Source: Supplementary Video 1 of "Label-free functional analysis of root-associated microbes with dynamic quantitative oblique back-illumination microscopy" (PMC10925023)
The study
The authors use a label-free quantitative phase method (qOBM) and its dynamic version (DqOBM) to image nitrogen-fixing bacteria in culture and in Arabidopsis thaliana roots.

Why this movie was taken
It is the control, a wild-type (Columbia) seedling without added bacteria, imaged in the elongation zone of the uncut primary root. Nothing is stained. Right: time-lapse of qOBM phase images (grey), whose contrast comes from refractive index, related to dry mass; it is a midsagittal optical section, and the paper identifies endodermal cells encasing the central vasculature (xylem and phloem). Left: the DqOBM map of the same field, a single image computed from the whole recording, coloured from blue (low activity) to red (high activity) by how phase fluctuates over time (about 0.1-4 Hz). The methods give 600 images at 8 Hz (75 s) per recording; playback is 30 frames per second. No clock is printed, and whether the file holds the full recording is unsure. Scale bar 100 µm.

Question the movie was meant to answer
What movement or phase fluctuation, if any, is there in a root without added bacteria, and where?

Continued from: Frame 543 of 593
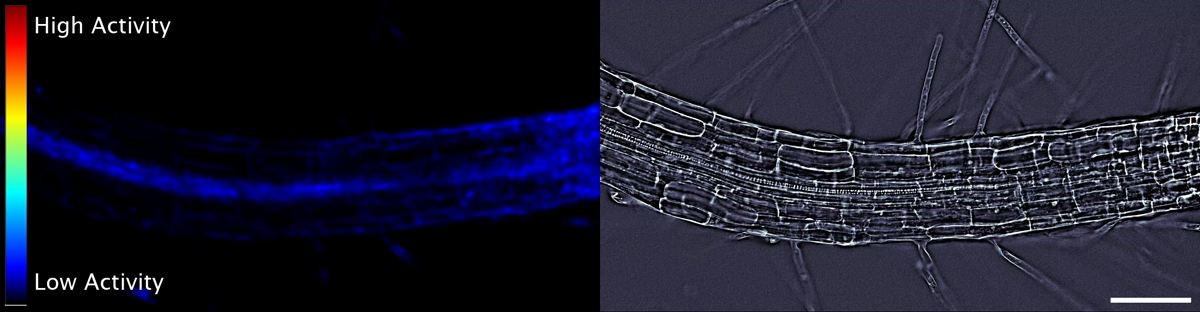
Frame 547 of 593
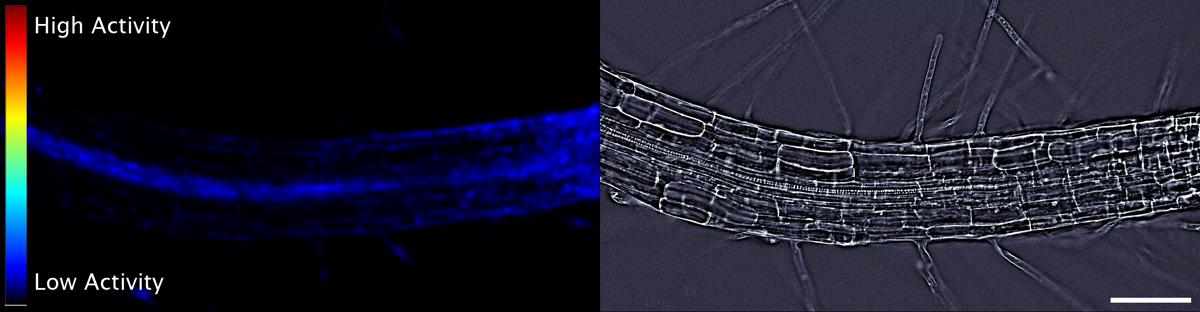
Even this half second (if each movie frame is one 8 Hz image) falls within the strand's continuing traffic: the long-running granule at the older end would advance only a micrometre or so, about one granule width. Cortical walls and xylem bands stay in register, as expected for walled, turgid tissue.

This shows why the traffic is easy to overlook. At a few micrometres per second an organelle moves only a fraction of a micrometre between successive images, so sampling is fine enough to follow it. The granules are small and faint beside crisp walls, however, and in widely spaced views one is easily mistaken for another, so their paths appear as flicker. Following them through successive images turns that flicker into runs. The outer cells and hairs show no comparable runs, so any traffic there is smaller, fainter or slower than in the strand.

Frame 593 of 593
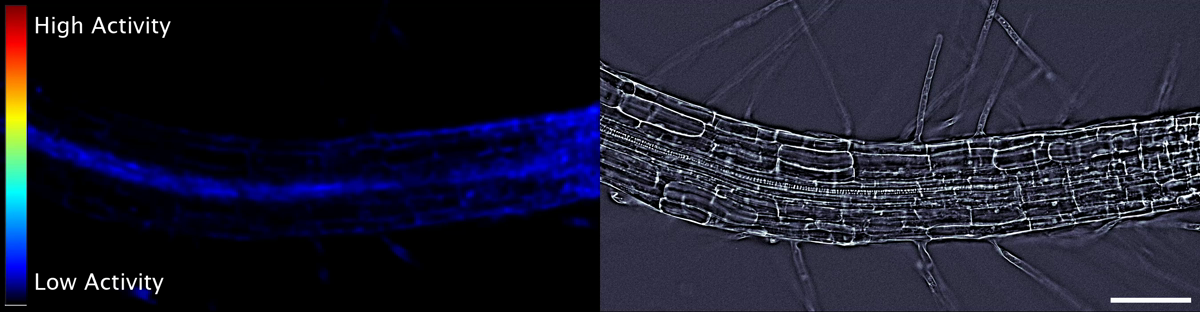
The root ends with its walls where they began and its vascular strand still trafficking: a granule covers about 9 µm toward the older end at 2.4 µm/s, and the long run there reaches about 50 µm. Only the first 3.5 s or so of this interval carry change, because the last frames nearly repeat one picture. At 593 frames the file nearly matches the 600-image recording, so one image per frame, about 72 s of movement in all, is the likely timing.

The activity map covers fluctuations of roughly 0.1-4 Hz. Growth and slow nuclear movement mostly fall below that band, whereas granules passing a point within a second or so fall inside it. The map therefore favours the kind of movement the strand shows.

For this control, then, the uninoculated root is not motionless. Granules run both ways along the vascular strand, probably organelles on actin, and grains wander in the short-celled stele, while hairs and most outer cells show little. Runs are typically about 1 µm/s late in the recording against about 2 µm/s early, so the traffic may be easing. Bacterial activity in or near the strand would need to stand out from that baseline.

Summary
This root is a set of nested cell files, with short, closely packed cells at the younger end. Longer, probably vacuole-filled cells, emerged hairs and a banded xylem strand mark the older end. Over about 72 s of movement (593 frames, likely at 8 Hz, the last 17 or so nearly repeating one picture), walls, hairs and xylem bands kept their positions to within a micrometre. The root did not measurably lengthen; its younger end only shifted sideways by about 0.7 µm.

Inside the vascular strand, small granules travel lengthwise throughout, in both directions, typically at 1-4 µm/s and for 10-50 µm. They are probably organelles carried on actin by myosin in narrow living cells beside the xylem. In the stele between the short cells, grains mostly wander in place.

The activity map, one image for the whole recording, is at the low end throughout, strongest in the vascular strand and younger end.

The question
The movie answers this largely. Without added bacteria, the root still moves: granules run along the vascular strand (for example frames 35 to 79, 60 to 163 and 419 to 570), and that traffic probably accounts for the strand's mapped activity. The hairs show no runs, and most outer cells show little. The rise of mapped activity in the outer files toward the younger end is less certain, because it follows the slight sideways shift of the walls as closely as it follows cell contents.

Outside the root, a ring-shaped body about 15 µm across drifts in the medium beside the older part. It moves toward the older end by roughly 85 µm over the recording, at a little under 1 µm/s up to frame 331 and about 1.6 µm/s afterwards. It fades steadily but is still faintly visible at the end. A map patch lies on the early part of its path, which suggests the map responds to real motion there.

One recording cannot show how far this baseline varies between roots, and without stains the granules cannot be identified.

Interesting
First, the strand's traffic is bidirectional within nearly the same file, and fluctuation is stronger beside the xylem bands than on them. That favours organelle transport in living stele cells over sap flow (moderate to high confidence). Actin or myosin inhibitors and fixed roots would separate active, thermal and optical contributions; organelle and cell-type markers would assign the source. Endophytic bacteria are unlikely in this control but not excluded; DNA staining and plating would test for them.

Second, typical run speed falls from about 2 to about 1 µm/s, and fast fluctuation in the strand drops by about a tenth, while the outer cells' level does not change. The traffic may be easing, perhaps from stress or mounting, though slight focus change could contribute (low to moderate confidence). Longer recordings would tell.

Third, the hairs differ. The sharply focused hair with fixed compartments is nearly dark in the map, whereas some hairs on the opposite side show patches near their bases. This could reflect age, stress, focus or slight displacement (low confidence). A viability dye, a vacuolar membrane marker and focal stacks would separate these.

